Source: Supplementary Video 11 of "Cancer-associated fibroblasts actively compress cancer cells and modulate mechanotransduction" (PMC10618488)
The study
The authors ask how cancer-associated fibroblasts (CAFs) interact mechanically with cancer cells, using mouse tumours and cultures on soft gels with force measurements.

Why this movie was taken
It tests whether fibronectin made by CAFs matters for what they do around cancer cells. Circular clusters of primary human colorectal cancer cells from patient-derived xenografts (patterned at 150 µm radius) are surrounded by mouse CAFs on a collagen-coated polyacrylamide gel with fluorescent beads. Top row: CAFs with control siRNA. Bottom row: CAFs with siRNA against fibronectin (Fn1). Left: DIC image; the legend gives the solid red line as the cancer cell cluster contour and the dashed red line as the inner contour of the surrounding CAFs. Right: the same field with traction arrows, the forces cells exert on the gel, calculated from bead displacements; colour gives size, 0 (blue) to 400 Pa (dark red). Black line: cluster boundary. Clock in hh:mm, from 12:00 to 36:00; images were taken every 30 or 60 min. Scale bar 100 µm.

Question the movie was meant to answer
Do cluster shape, CAF arrangement and traction forces over time differ between control and fibronectin-depleted CAFs, and if so, how?

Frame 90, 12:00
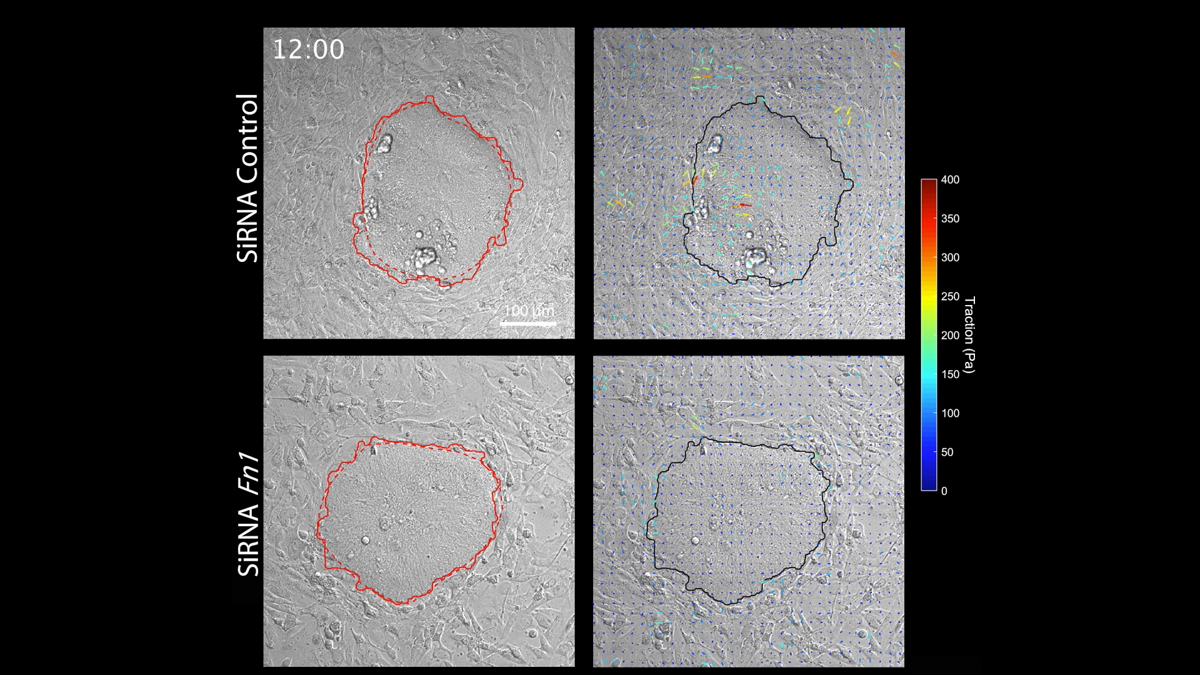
Two cell populations share a soft, collagen-coated gel: a cohesive island of colorectal cancer cells, and the fibroblasts (CAFs) surrounding it. CAFs pull on their substrate with actomyosin through integrin adhesions. In other work, they also secrete fibronectin and stretch it into fibrils, which can link neighbouring cells mechanically. A connected ring of contractile CAFs could squeeze the island, and depleting *Fn1* tests whether that requires CAF-made fibronectin. Collagen still offers the knockdown cells a foothold, so any defect need not mean simple loss of adhesion.

At 12 h both islands are still broad and flat, close to their patterned 300 µm diameter, so neither has been strongly compacted. Control CAFs form a dense layer, with many elongated cells lying along the island's edge, and their inner contour sits slightly inside the cancer boundary, suggesting limited overlap. *Fn1*-depleted CAFs are sparser and more separate, with bare gel between them. Control tractions are patchy, exceeding 300 Pa at a few spots at and inside one flank of the island, whereas the knockdown field is mostly below 150 Pa. No continuous ring of inward or outward traction is evident yet. The lower CAF coverage could itself reduce force, whether knockdown caused it or not.

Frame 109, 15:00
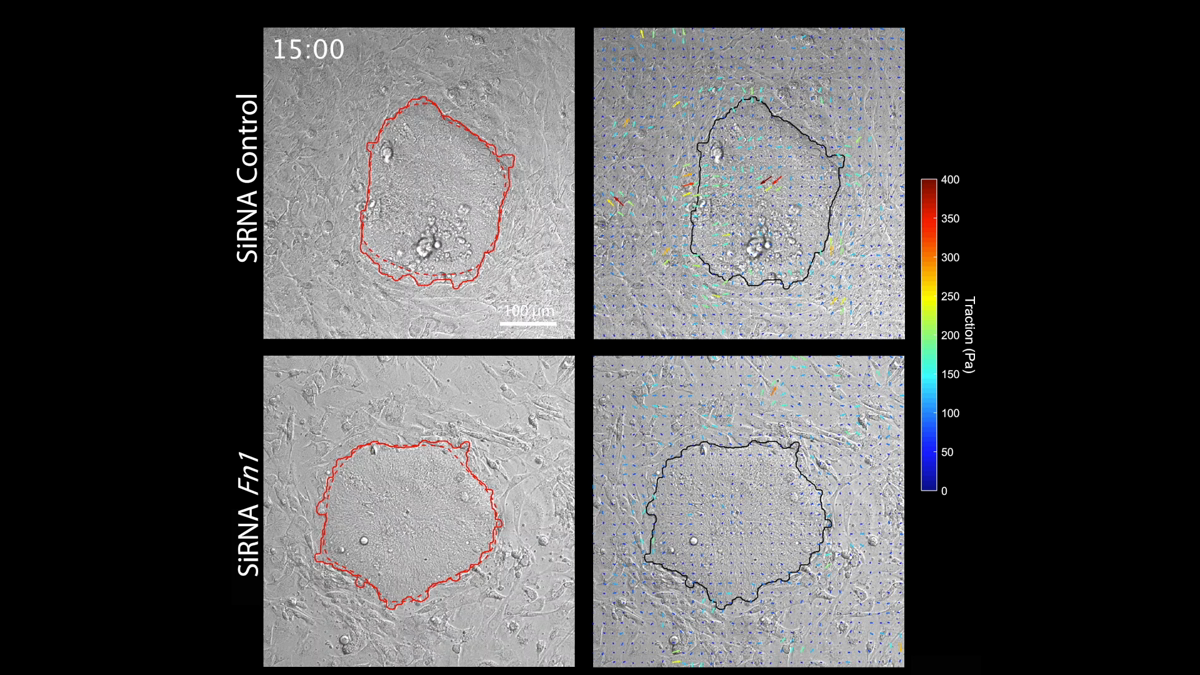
The control island has begun to shrink while the *Fn1*-knockdown island keeps its size, an early hint that CAFs with normal fibronectin can deform the cancer cells. The control outline loses about 6% of its area, nearly all from its width. Part of that loss is a loose clump of cells now left outside the traced edge. The CAF opening also loses about 6% of its area, with only a few per cent in each direction, so this is a mild early closing and not yet a clear squeeze along one axis.

Control CAFs remain packed, many lying parallel to the island's edge. Tractions of about 150–300 Pa now appear along more of that edge, with stronger spots persisting inside the island and in the CAF layer. They still do not form a continuous ring, and strong traction inside the island could come from cancer cells or CAFs beneath them.

Knockdown CAFs also elongate and align along parts of the edge, and one spot among them approaches 300 Pa, so they can still adhere and pull. Their pulling stays scattered, probably because gaps and missing fibronectin leave them poorly coupled.

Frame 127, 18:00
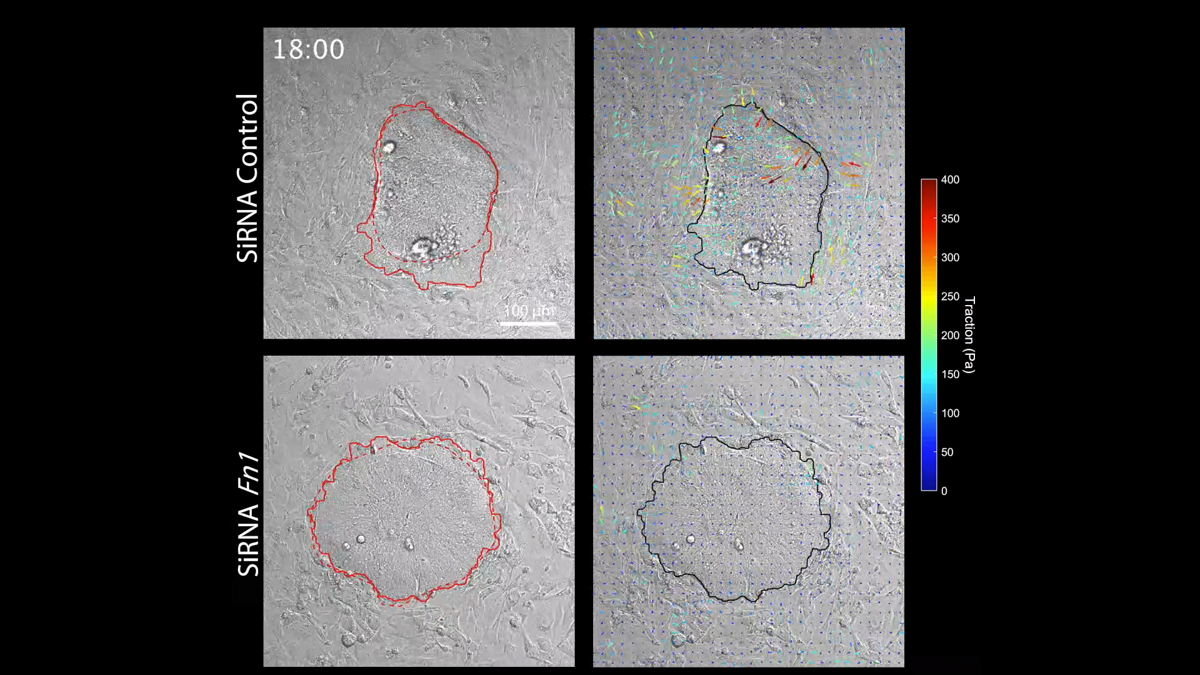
Control CAFs are closing in quickly on the cancer island from several sides. Their inner contour shrinks by about 14% in width and 11% in length, losing more than a fifth of its area in 3 h, while the island itself mainly loses width. At its lower end the CAF contour now lies some 40–50 µm inside the cancer boundary, so CAFs are probably advancing over or under the cancer cells there. Much of this closing may therefore be CAF movement across the island, with less compression of the cancer sheet itself.

The forces strengthen at the flanks. Tractions reach 300–400 Pa on one flank, pointing largely toward the island, then ease there as strong pulling builds around the opposite shoulder. A protruding cancer corner at that shoulder drops out of the outline in the last half hour; one abrupt step cannot tell CAF pulling from cancer-cell contraction or a retraced edge.

The *Fn1*-knockdown island rounds up and widens by about 3%. One CAF spot among its sparse neighbours briefly exceeds 300 Pa, then fades. Contractility therefore survives knockdown, but pulling is neither sustained nor focused at the edge, perhaps because these CAFs lack a shared matrix or sufficient density.

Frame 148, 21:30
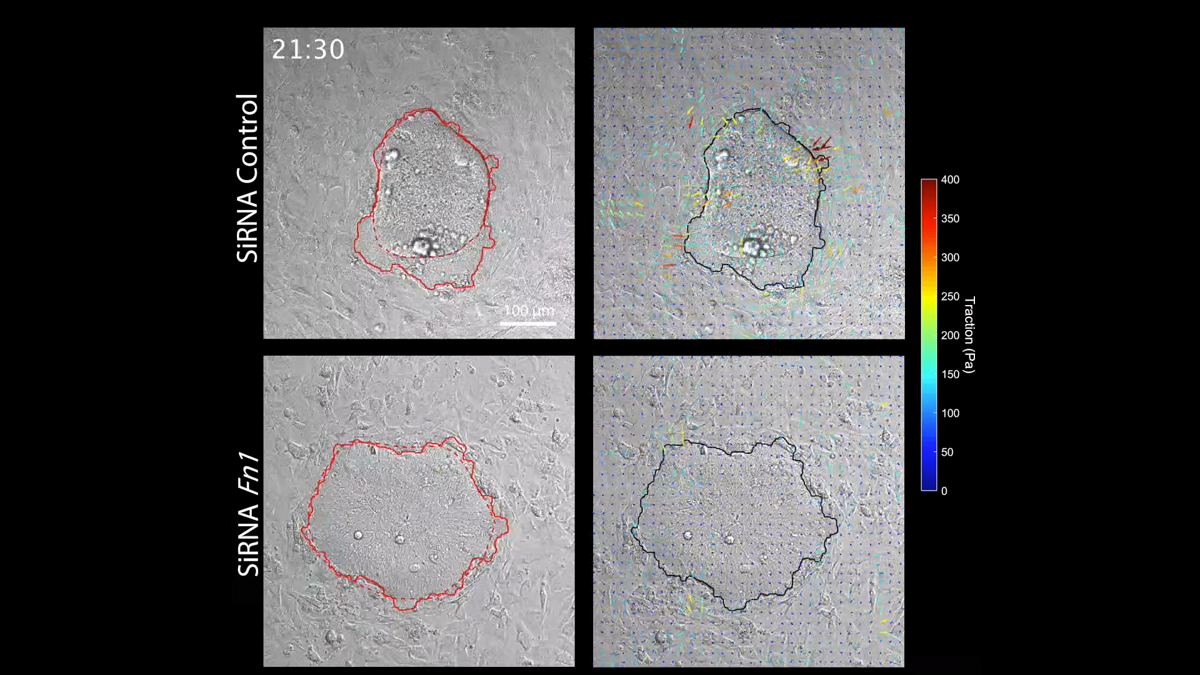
Control CAFs keep tightening their inner contour even though the cancer outline has nearly stopped shrinking. The CAF opening narrows by about 7%, while a fringe of flat cancer cells stays outside it at the lower end. Cancer cells within the opening look more granular and rounded, especially along its lower rim, suggesting that they are being crowded into a thicker mass; single-plane DIC cannot confirm height. The strongest tractions, 300–400 Pa and largely directed into the island, persist at one shoulder and move from inside its edge toward the edge itself. Pulling on the opposite flank comes in bursts. The shoulder protrusion is back in the outline by 18:30 and then comes and goes, so this edge is not being drawn in steadily.

The *Fn1*-knockdown island spreads another 7% in width and about 4% in height, becoming angular instead of round. Elongated CAFs line some straighter edges and may locally restrain spreading, but tractions remain mostly weak and scattered, with no sustained constriction.

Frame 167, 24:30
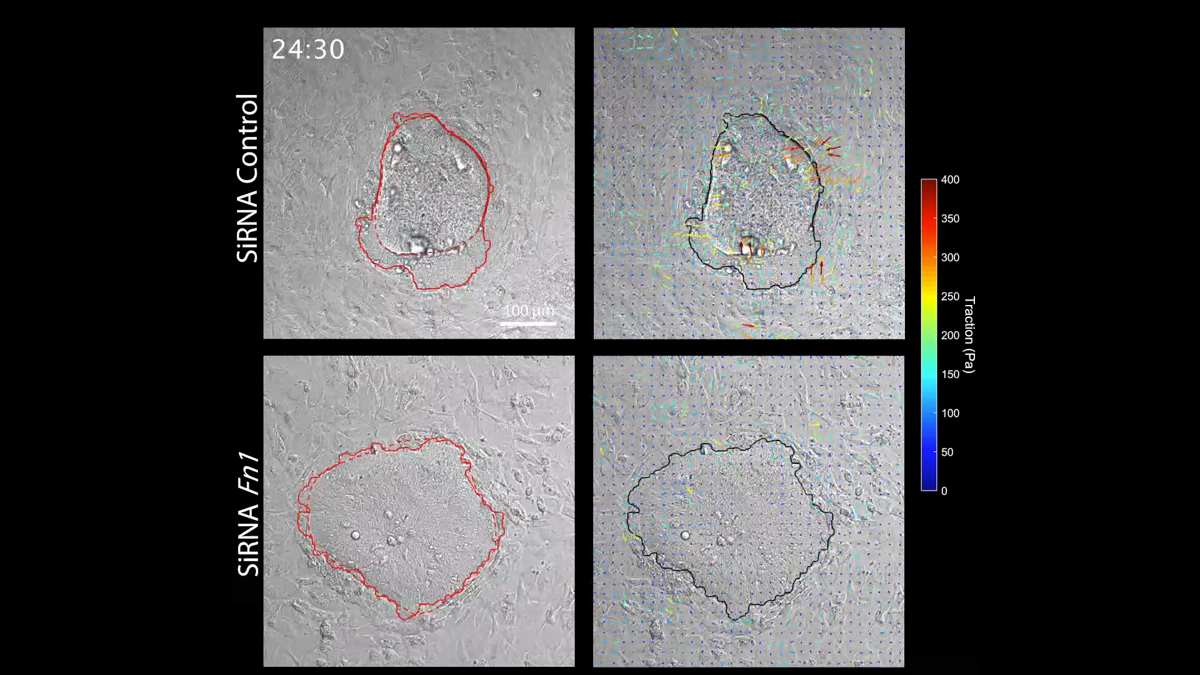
Control CAFs keep closing slowly while they start to pull at new places around the island. Their opening loses about another 8% of its area in 3 h, mostly by the lower rim moving in, and the cancer cells inside it become darker and coarser in DIC. The loose rounded cells along that rim gather against a sharper CAF boundary, fitting continued crowding and perhaps thickening. From about 22:00 a new traction site builds beneath this rim, reaching 300–400 Pa, while pulling on the lower flank opposite the strong shoulder weakens. That rim is inside the cancer outline, so overlapping CAFs probably do the pulling, although cancer cells could contribute. Inward pulling persists at the shoulder, but new strong tractions at the other lower flank and below the island run mainly along the edge, as expected if aligned CAFs transmit tension around it.

The *Fn1*-knockdown island stops widening and lengthens by about 5%. By 23:30 one upper corner has rounded off, after local traction there had faded. Its CAFs still pull weakly and leave gaps, so local reshaping continues without overall compression.

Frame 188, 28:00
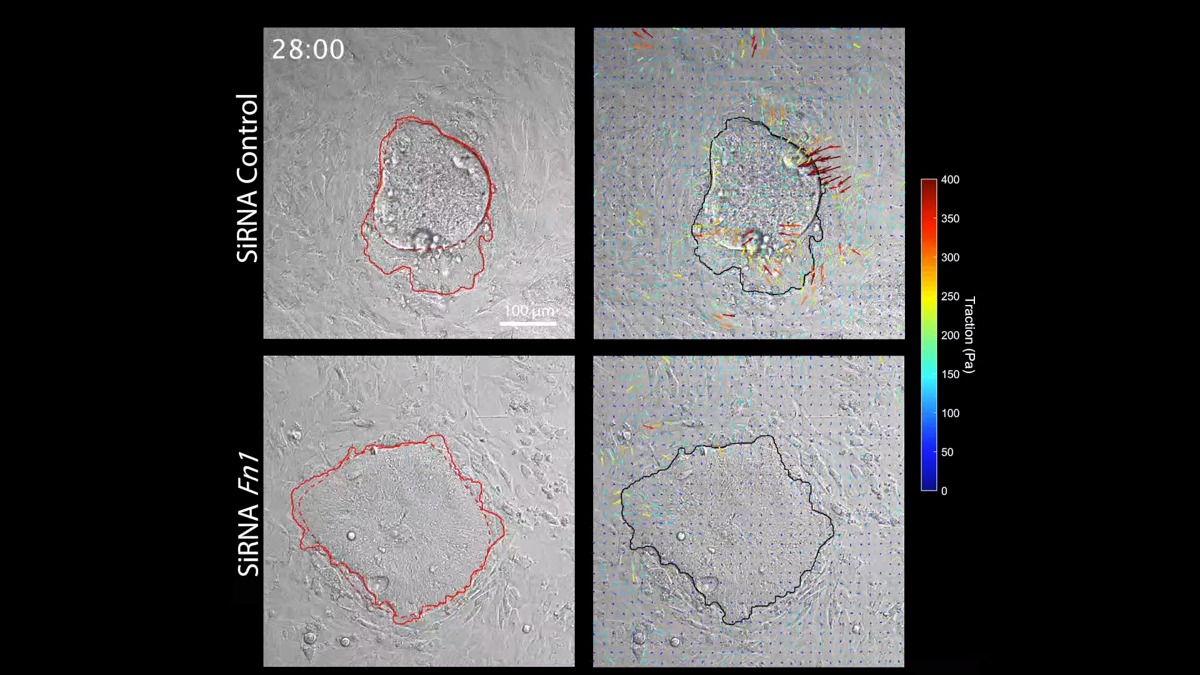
Control CAFs are now focusing force on the island more than shrinking its outline. Between 24:30 and 25:00 a compact group of parallel, inward tractions near 400 Pa forms at the strong shoulder, and it persists to 28:00; strong traction across the field roughly triples over the interval while the CAF opening loses only about 5% of its area. Tension in a curved, contractile band of CAFs would drag the gel inward like this. A small cancer protrusion beside it, outlined at 25:00, is gone by 26:00. Tractions running along the lower flank also strengthen by 25:30 and hold to 28:00, while pulling near the lower rim spreads. That rim draws inward, shortening the CAF opening by about 6%, while the flat cancer fringe beyond it remains. Rounded cells pile up at the rim and the mass gains a brighter, steeper-looking edge, supporting thickening. Strong tractions far from the island show that CAF contraction is not confined to its edge.

The *Fn1*-knockdown island grows another 3–4% in each direction. An opposite upper corner sharpens, and one side corner passes the CAF contour by about 20 µm. Modest tractions near that side corner do not stop its advance; probably these CAFs guide the edge locally but cannot constrain it.

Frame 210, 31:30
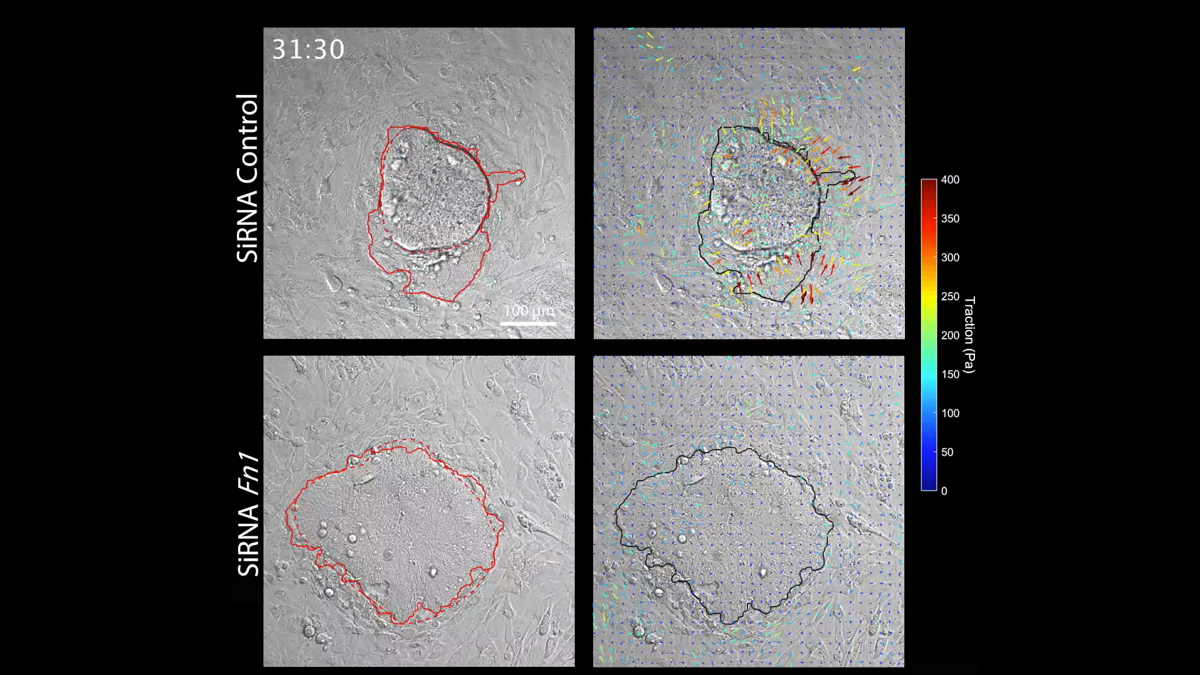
Control CAFs now spread their inward pull around more of the island. Traction at the strong shoulder dips at 29:30, recovers by 30:30–31:00, then becomes weaker and broader, so this force is renewed in bursts. From 29:30, tractions of 300–400 Pa rebuild at the lower flank and by 31:30 reach under the flat cancer fringe, many pointing toward the rim. Together with pulling above the shoulder, they form an arc rather than a complete ring.

The CAF opening loses about 9% of its area, more in width than in length, and a dark crescent develops along its shoulder edge, fitting a steeper, thicker cancer mass. The large clump of rounded cells gives way to a row along the rim. At the shoulder the outline now includes a finger about 60 µm long that ends at a rounded cell lying among the CAFs, and a shorter one there at 29:00 had vanished by 29:30. Since small rounded bodies lie there without a finger too, this does not show cancer cells escaping.

The *Fn1*-knockdown island loses its upper corner by 29:00 but stays broad and flat. CAF tractions fall mostly below 150 Pa, so local retraction or retracing explains this better than squeezing.

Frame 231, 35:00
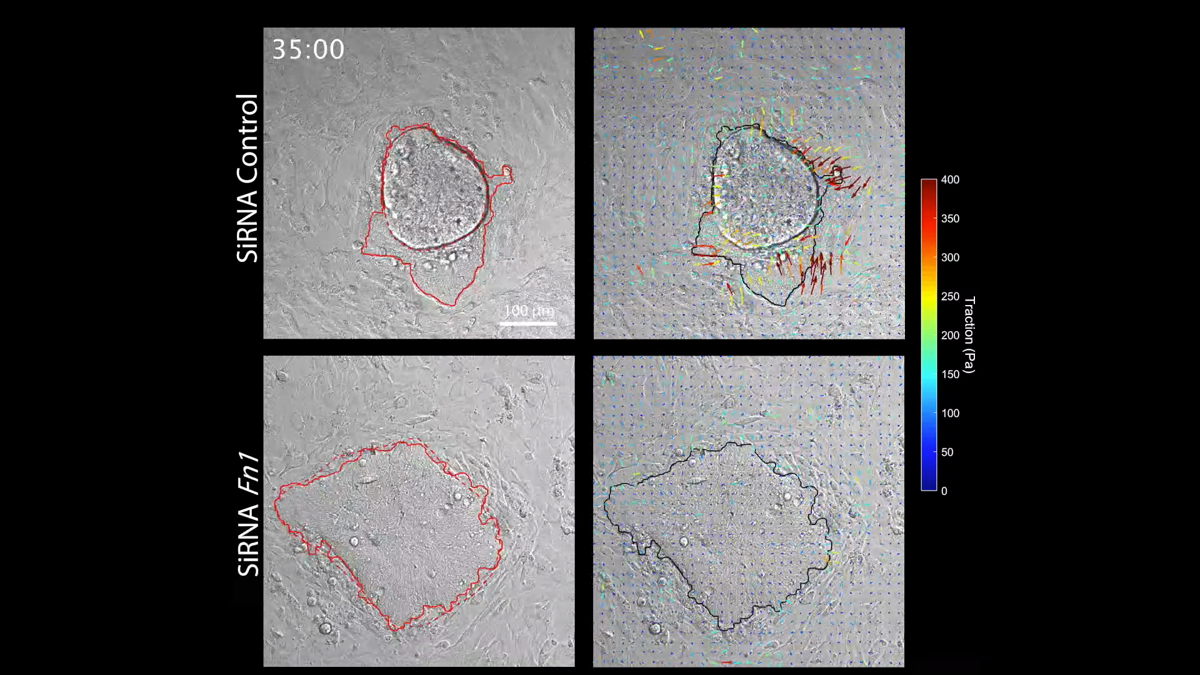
Control CAFs now pull harder while closing only slowly, so the ring is mostly loading and rounding the cancer mass. The CAF opening loses about 7% of its area, most of it before 33:00. By 32:30, inward tractions near 400 Pa concentrate at the shoulder and lower flank, and both persist to 35:00, with the lower flank still gaining as the shoulder eases somewhat. Force also builds toward the island at the opposite lower corner, fitting tension in a curved CAF band anchored at a few strong sites, though the arc remains patchy. The mass is smoother and rounder, with a steep-looking rim, as expected if confined cells bulge upward. The flat fringe outside tapers into two lobes but is not cleared. The shoulder finger drops out of the outline by 32:30 and returns by 35:00 although rounded material stays near its tip, which points to intermittent tracing more than to cells moving out and back.

The *Fn1*-knockdown island widens another 5%, to about 410 µm, as one corner advances roughly 20 µm. CAFs align along its straightening lower side, but tractions stay mostly below 150 Pa with brief isolated spots. Alignment alone therefore does not produce compression; connected, sustained contractility is probably what is missing.

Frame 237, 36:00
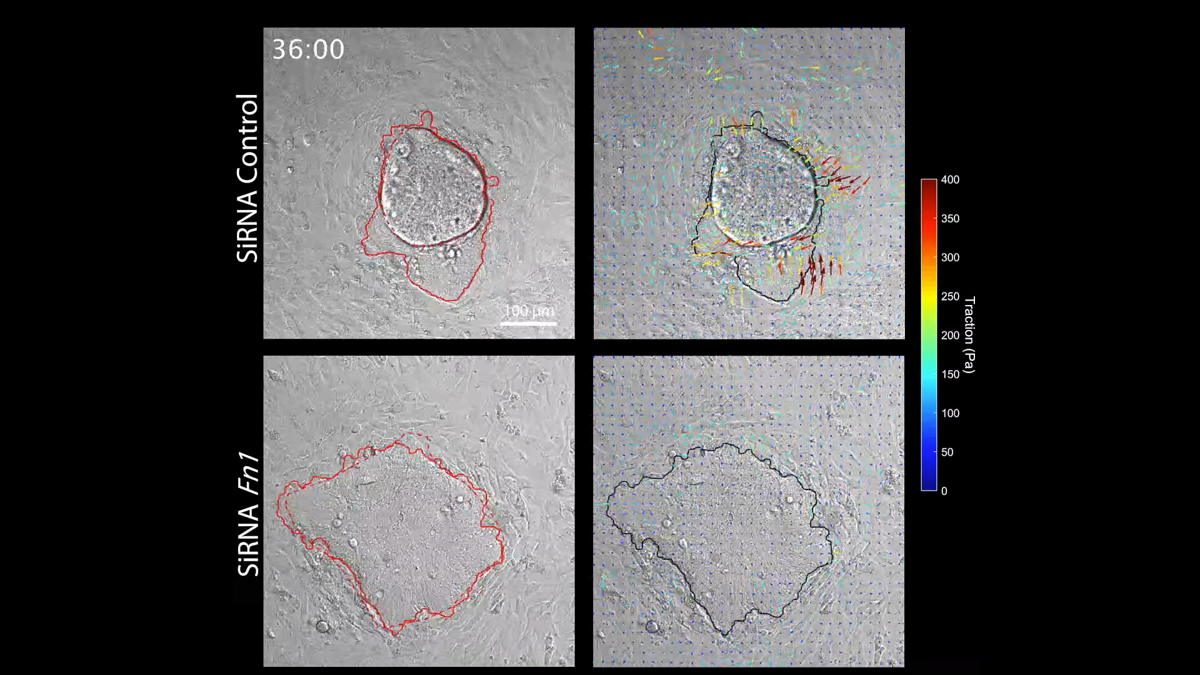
Control CAFs end the movie holding a rounded, thick-looking cancer mass, even as their strongest pulling eases. The opening stays near 180 by 210 µm over this hour. Inward tractions near 400 Pa remain at the shoulder and lower flank, but strong traction across the field falls by about a third, most clearly at the shoulder and beneath the fringe. The mass does not visibly relax as this happens. Enough tension may remain to confine it, or cell adhesions and matrix may hold the shape for a while; earlier dips in force also recovered, so this one may be another fluctuation. The shoulder finger vanishes at 35:30 and is only a stub at 36:00, too erratic to call escape. The flat fringe remains, so enclosure is incomplete.

The *Fn1*-knockdown island stays about 410 µm wide and flat. A notch at its leading corner appears and refills, while tractions remain mostly below 150 Pa.

Depletion therefore accompanies lost compaction and weak, scattered force, despite CAF alignment. Fibronectin probably couples CAFs into a load-bearing ring, but sparser knockdown CAFs could also contribute, and this single pair of fields cannot separate these causes.

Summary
CAFs pull on the gel with actomyosin through integrin adhesions. If matrix and cell contacts link them, a curved band of CAFs can carry tension around the cancer island and squeeze it. At 12:00 both islands are broad and flat, with patchy or weak traction. Control CAFs close fastest between 15:00 and 18:00, when their opening loses more than a fifth of its area, and by 18:00 they pull at 300–400 Pa at one shoulder. By 24:30 the enclosed cancer cells look darker and coarser. Strong traction then roughly triples by 28:00 and forms an arc around the shoulder and lower flank by 31:30. By 36:00 the enclosed mass is round and steep-rimmed. The CAF opening shrinks from about 260 by 310 µm to 180 by 210 µm, halving its area, although a flat cancer fringe remains outside it. *Fn1*-depleted CAFs align along parts of their island but pull mostly below 150 Pa. That island spreads from about 340 to 410 µm wide and stays flat and angular. Fibronectin probably helps couple CAFs into a load-bearing ring.

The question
Yes, all three differ. Control CAFs form a closing, mostly continuous contour and the cancer cells inside it round up, whereas knockdown CAFs follow a widening edge around a flat island (18:00, 24:30, 36:00). Control tractions become strong, inward and concentrated around the island, though never a complete ring (31:30, 36:00); knockdown tractions stay weak and scattered, with brief exceptions. The movie answers clearly that these two fields differ, but only partly that fibronectin is responsible. Knockdown CAFs are already sparser at 12:00, each condition is one field, and neither fibronectin loss nor its rescue is shown. Thickening is inferred from DIC alone here.

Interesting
1. Control CAFs tighten inside the cancer outline, leaving flat cancer cells outside (18:00–36:00). They probably crawl over the island and pinch it from above: in a labelled coculture from the same study (Supplementary Video 2), the CAF ring closes on top of the cancer cells. In confined spheroids, fibroblasts need their own fibronectin to spread over cancer cells, even when contractility is inhibited (PMC10869726). Knockdown CAFs may therefore lack a path over the island as well as coupling. Labelled confocal stacks of the knockdown, with or without a fibronectin coating, would tell.

2. Closing and force do not rise together. The opening shrinks at about 8% of its area per hour at 15:00–18:00, when strong traction is still modest, but only about 1% per hour at 24:30–28:00 while strong traction triples. It keeps closing at about 2% per hour after 31:30. Early closing may be mostly CAF advance, with force building later against crowded cancer cells or gel anchorage. I am fairly sure of the timing, less of its cause. Blebbistatin or Y-27632 removes traction and relaxes the ring in the same study (Supplementary Video 6); adding either at 15:00 and at 28:00 would show which phase needs contractility.

3. By 36:00 knockdown CAFs lie in aligned layers along straight sides of the island, yet compression is absent. Alignment may guide cancer spreading without transmitting force, a tentative reading. Density-matched CAFs, with or without restored fibronectin, would separate coverage from coupling.

